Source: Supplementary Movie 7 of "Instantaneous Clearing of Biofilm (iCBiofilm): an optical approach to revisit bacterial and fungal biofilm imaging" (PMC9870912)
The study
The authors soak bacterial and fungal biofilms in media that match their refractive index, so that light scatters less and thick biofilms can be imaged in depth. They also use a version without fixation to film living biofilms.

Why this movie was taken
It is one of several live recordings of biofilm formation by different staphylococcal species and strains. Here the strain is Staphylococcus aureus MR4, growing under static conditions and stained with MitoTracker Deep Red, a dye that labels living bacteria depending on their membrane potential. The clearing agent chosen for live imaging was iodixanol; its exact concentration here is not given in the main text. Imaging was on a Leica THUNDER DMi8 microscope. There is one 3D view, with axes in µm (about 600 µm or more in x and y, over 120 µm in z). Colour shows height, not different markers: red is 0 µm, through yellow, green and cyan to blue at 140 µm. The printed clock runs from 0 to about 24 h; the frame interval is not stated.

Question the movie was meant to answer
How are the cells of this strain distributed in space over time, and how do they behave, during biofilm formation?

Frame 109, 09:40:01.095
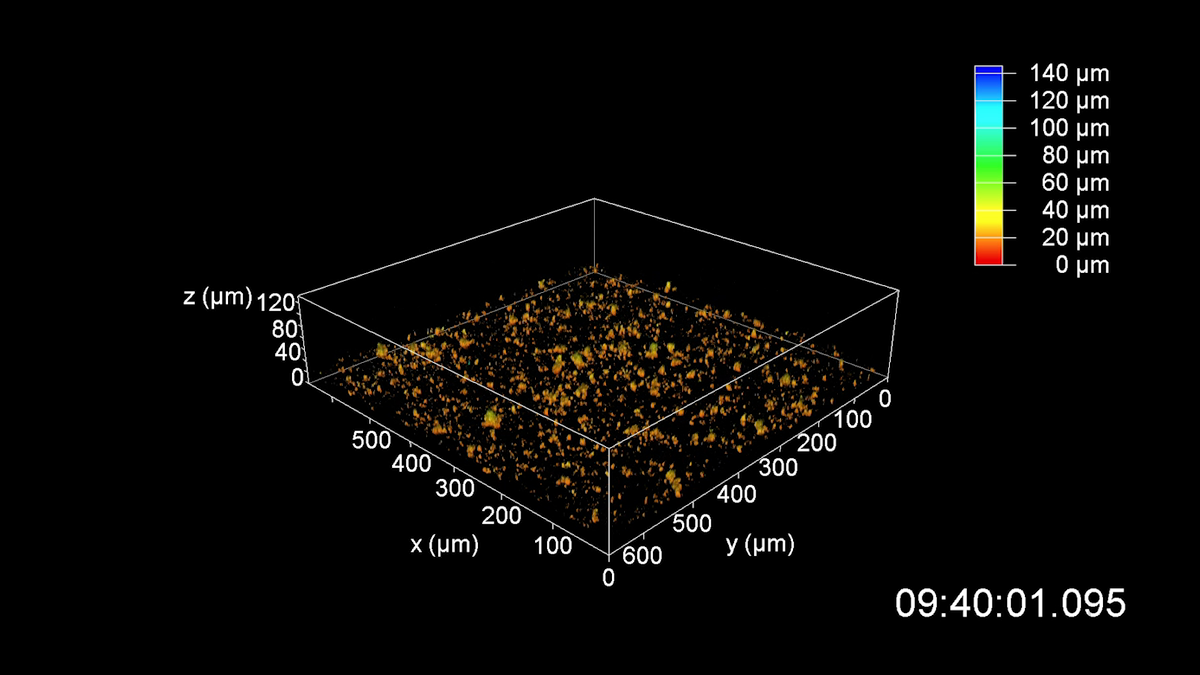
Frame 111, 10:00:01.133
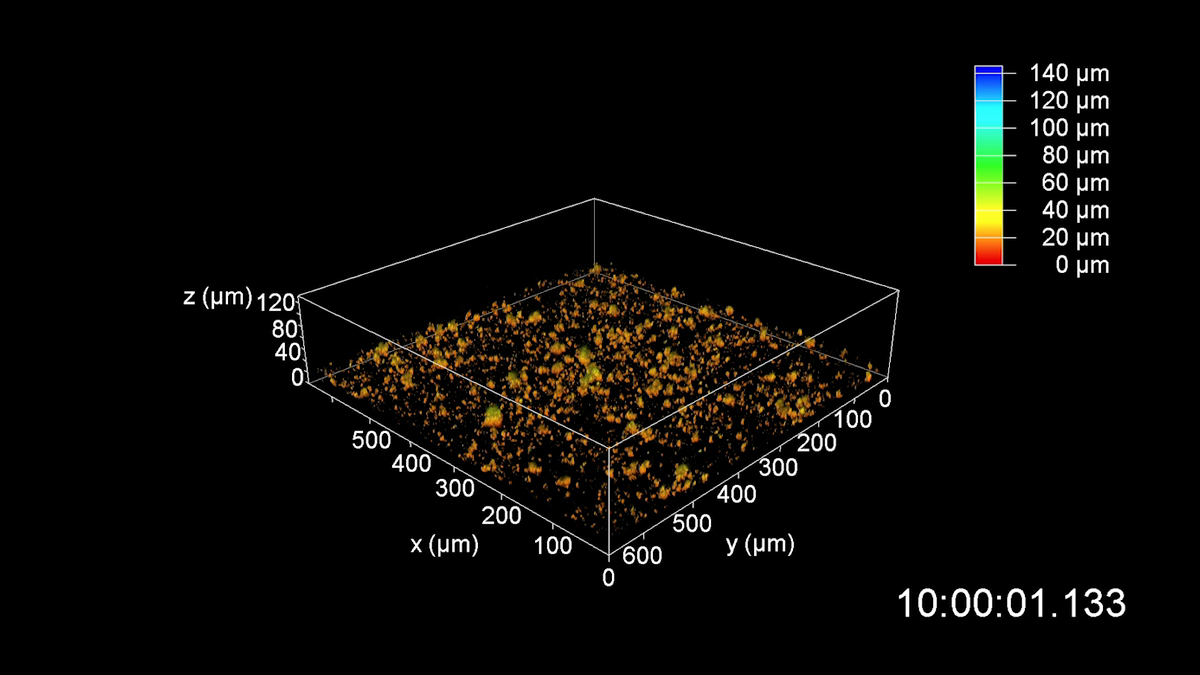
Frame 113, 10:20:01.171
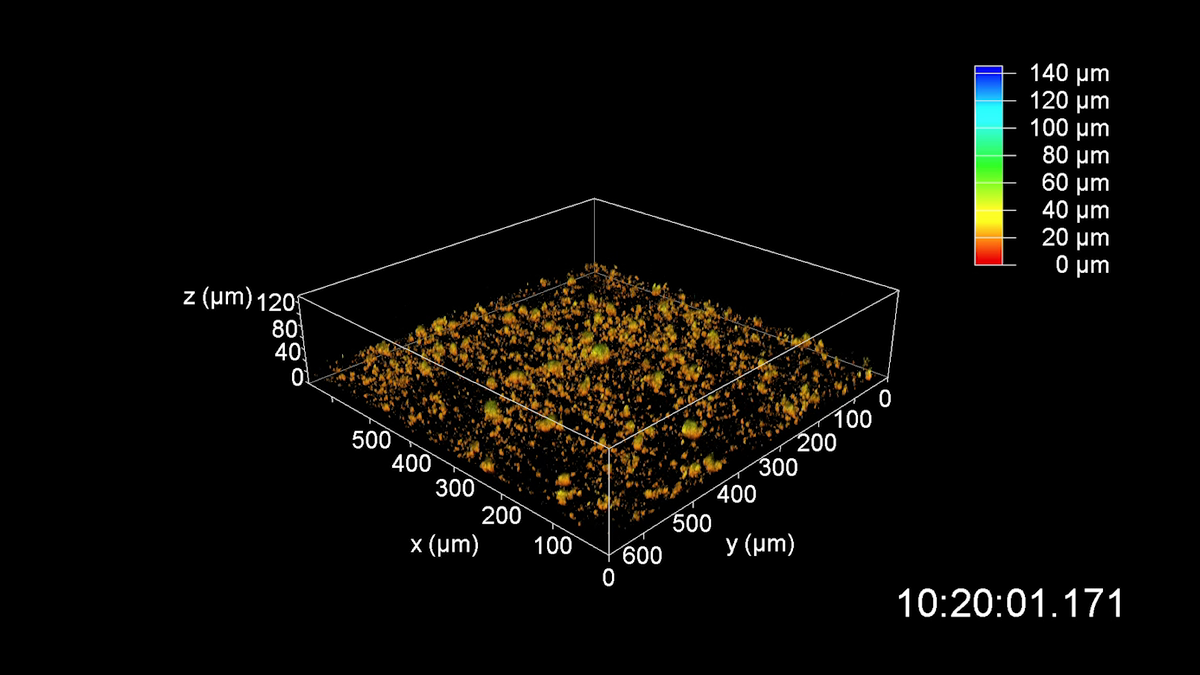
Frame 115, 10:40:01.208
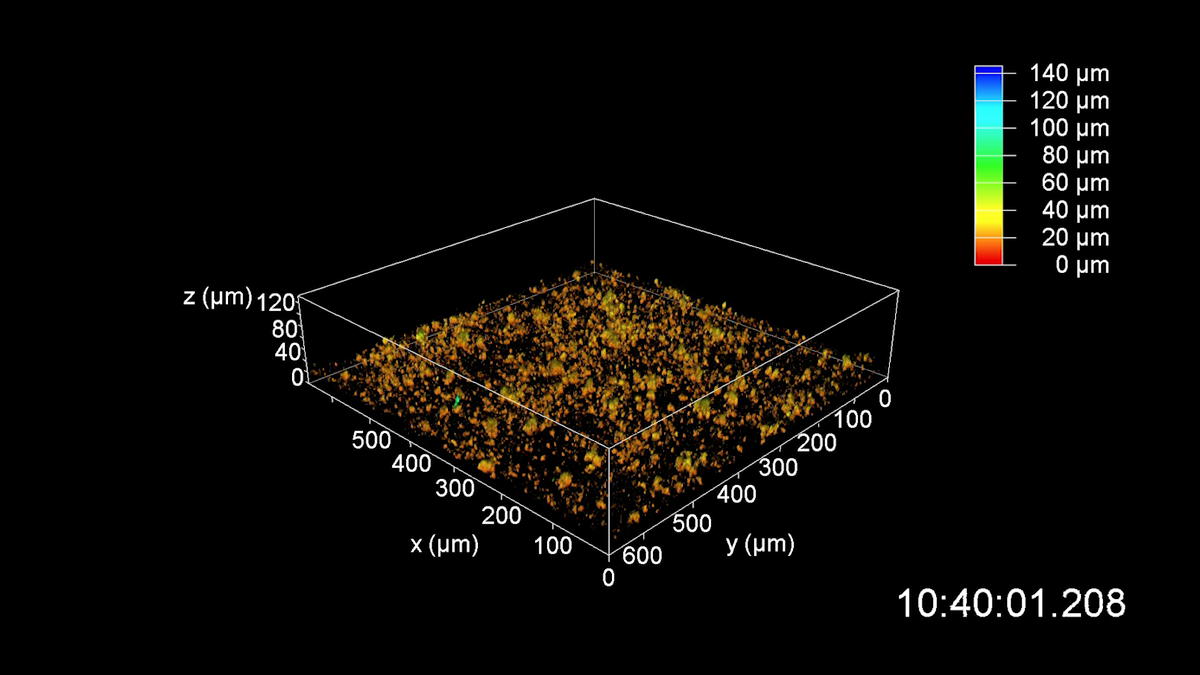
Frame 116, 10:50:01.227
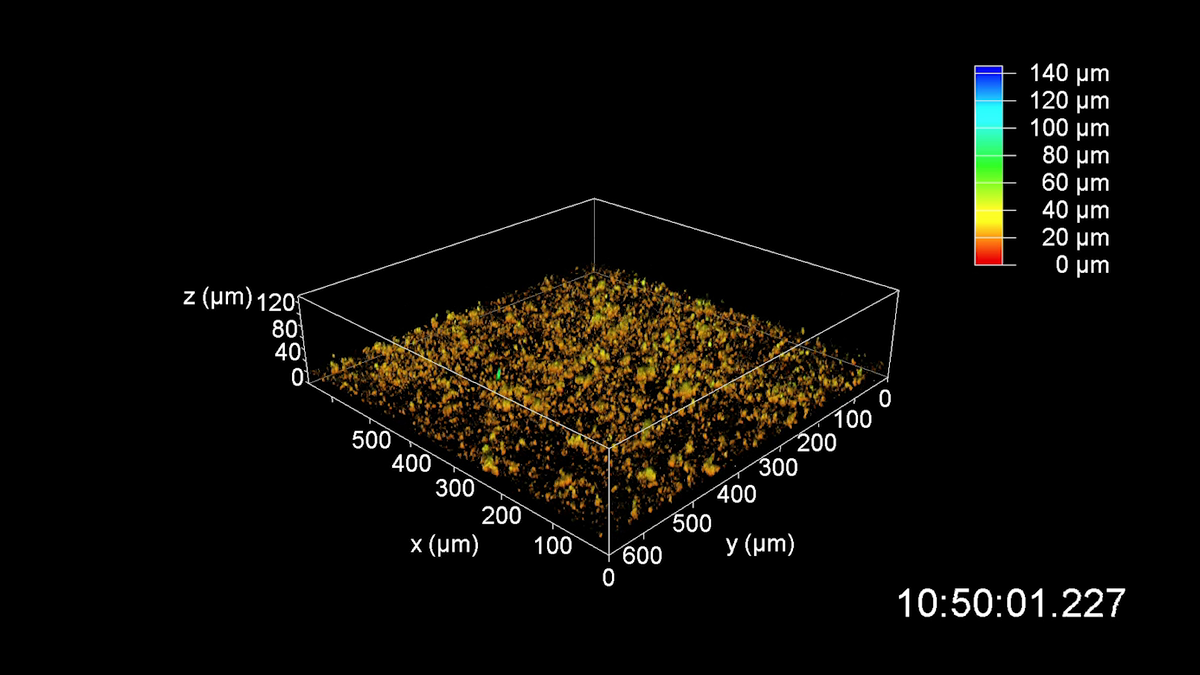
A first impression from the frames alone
MR4 clusters coarsen into mounds, then break down to a finer-grained carpet while cell density keeps rising. Seen: between 9:40 and 10:20 the cells gather into broad rounded mounds, with tops near 40-45 µm and bare gaps between them. By 11:40-12:10 the layer is denser, but its units are much smaller and the mounds are gone. Burial does not easily explain this, because the carpet at that time reads about 15-30 µm and 40 µm mounds should still stand out. Growing adhesive colonies would be expected to coarsen steadily, so a size peak followed by a fall is unusual. Established: S. aureus agr quorum sensing switches on at high density and induces surfactant peptides (PSMs) and proteases that weaken cell-cell binding; nuclease can cut matrix DNA. Inference: MR4 may pass through an aggregation phase and then a density-triggered loosening in which the released cells stay and spread over the surface instead of leaving. Passive break-up of weakly bound clumps, or exchange of settled aggregates with the liquid, could look the same.

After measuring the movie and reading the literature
Short-lived bacterial mounds give way to an even carpet
In one film of a drug-resistant Staphylococcus aureus strain, mounds of cells come and go within tens of minutes and are then replaced by a denser, finer carpet, whereas most clusters of another staphylococcus filmed in a similar way stay in place for an hour; how the mounds vanish is not settled.

First, what failed. If MR4 mounds broke up where they stood, the surface around them should brighten when they vanish. It did not: the surrounding ring gained no more than 0.015 over matched random sites, never clearly beyond error, and the 30 µm disc lost brightness. So the proposed release of cells that stay and spread is not shown. Rendered brightness is a poor stand-in for mass, so it is not excluded either.

What is seen is firmer. After flattening the floor to a top view, cluster size rises from 6.7 µm at 9 h to 12.6 µm at 10.3 h and falls to 5.9 µm at 12 h, while covered area climbs from 0.09 to 0.74. The fall occurs in 4 of 4 quadrants; the rise is weak, and one quadrant inflates the maximum. Mounds number 122 at 10 h and 18 at 12 h.

Crowding can imitate this. In S. epidermidis SE21, whose clusters persist, texture size and mound count also fall as the field fills. At equal coverage near 0.75, though, MR4 has 5.9 µm texture and 18 mounds against 10.5 µm and 150. Simple burial also predicts a coarser picture than the one recorded.

The first reading needs one correction. The mounds are not colonies that stand and then collapse. At 10 h, 57 of 122 still have a mound at the same site ten minutes later, and 23 after an hour; at 11 h, 12 of 102 and 1 of 102. In SE21 at 8 h it is 166 of 170 and 149 of 170. Looking backward in time gives similar figures at 10 h, so MR4 mounds are short-lived both before and after the supposed switch.

The best account is a loosely attached, mobile layer in which clumps form and vanish, with loss outpacing formation after about 10.5 h. Whether they fall apart, roll away, or are replaced by settling and dividing cells is open, as is the force moving them; flow or stage movement remains possible. A quorum-sensing or nuclease cause is untested here.

The authors chose MR4 for its fragile biofilm and report 'highly dynamic and mobile cells' in this movie. They do not describe the mounds or their loss, and no figure found shows MR4 over time. The nearest opened paper shows S. aureus clumps merging in liquid culture, followed by a growing dispersed fraction. Exodus under flow removes cells and precedes microcolonies.

This is 1 MR4 movie and one field, with 0 repeats possible. Raw stacks at sub-minute intervals, a flow-free chamber, and agr and nuc mutants would decide it.

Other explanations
(1) agr/PSM, protease or nuclease switch loosening clumps, with released cells retained (about 15%). For: timing at rising density. Against: clumps are already short-lived at 9.7-10 h; no local brightening on disappearance; no reporter, mutant or density series, so it cannot be tested here.
(2) Whole clumps roll or drift away, and single cells settle or grow in their place. For: the 30 µm disc loses brightness when a mound vanishes; coloured objects high in the volume in frames 104, 115 and 120; the authors report settling planktonic cells in Movie 5. Against: nothing direct; 22 to 30 of 103-113 mounds had no mound within 15 µm after 10 min at 9.67-10.33 h, so most could have moved only a little, although chance overlap is high.
(3) Burial or crowding as the full cause (about 10%). For: SE21 shows that filling shortens the correlation length and hides mounds. Against: matched-coverage difference, loss of brightness at sites, the added-mound test.
(4) Convection or stage movement acting on a non-adherent layer: not excluded as the force. Coherent patch motion at 12.7-14 h (directional agreement 0.72-0.93, about 6-12 µm per 10 min) but poorly matched motion at 10.7-12 h.
(5) Threshold choice or repeated frames: excluded. Display rescaling between frames cannot be excluded from rendered frames.

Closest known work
Nearest opened: PMC3399816. S. aureus aggregates in liquid culture arise by merging of small clusters in exponential phase, and the dispersed fraction grows in stationary phase, suggesting detachment (data not shown). Same: clumps gather, then the dispersed share rises. Differs: planktonic, PIA-dependent, not time-lapse on a surface.
PMC9870912 (source, opened): same movie, mobile cells stated; no transient mounds or later carpet.
PMC6960292 (opened): exodus under flow, Sae/nuclease-dependent and agr-independent; a mat loses cells and microcolonies follow. Differs: reversed order, coverage declines, whereas here it rises.
PMC2329812 (abstract only): agr reactivation detaches established biofilm; cells leave.
PMC5501909 (opened): spreading, comets, and darting (ejection from aggregates); surface translocation, not submerged biofilm mounds.
PMC8949161 (opened): aggregates and sessile biofilm in BHI, plasma and synovial fluid; passages read show no mound loss.
PMC10866020 (opened): S. aureus with Candida on agar at 3 h steps; passages read show no such loss.
PMC9200279 (abstract only): B. subtilis swarm-to-biofilm transition.
Left as new: measured turnover of surface mounds in one S. aureus strain, and their replacement by a finer, denser carpet within about 1.5 h.

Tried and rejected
Local break-up test: ring around vanished mounds shows no significant extra brightening and the 30 µm disc loses brightness, against spreading in place. Correlation-length fall as proof by itself: rejected, SE21 shows it too at high coverage. Global 10.33 h maximum: inflated by 1 of 4 quadrants. Burial: not sufficient. Threshold effect: rejected. Repeated frames: none. Rigid drift as the cause of low correlation: best shift gives only 0.11-0.37 at 10-12 h; patch matching 0.21-0.34 against a null of 0.18-0.23. Hue at mound sites is at most about 6 degrees above the field and near zero soon after, too small for heights, so the reader's 40-45 µm mound tops were not confirmed. A misplaced first outline was not used. One script returned nothing and a reduced version was run.

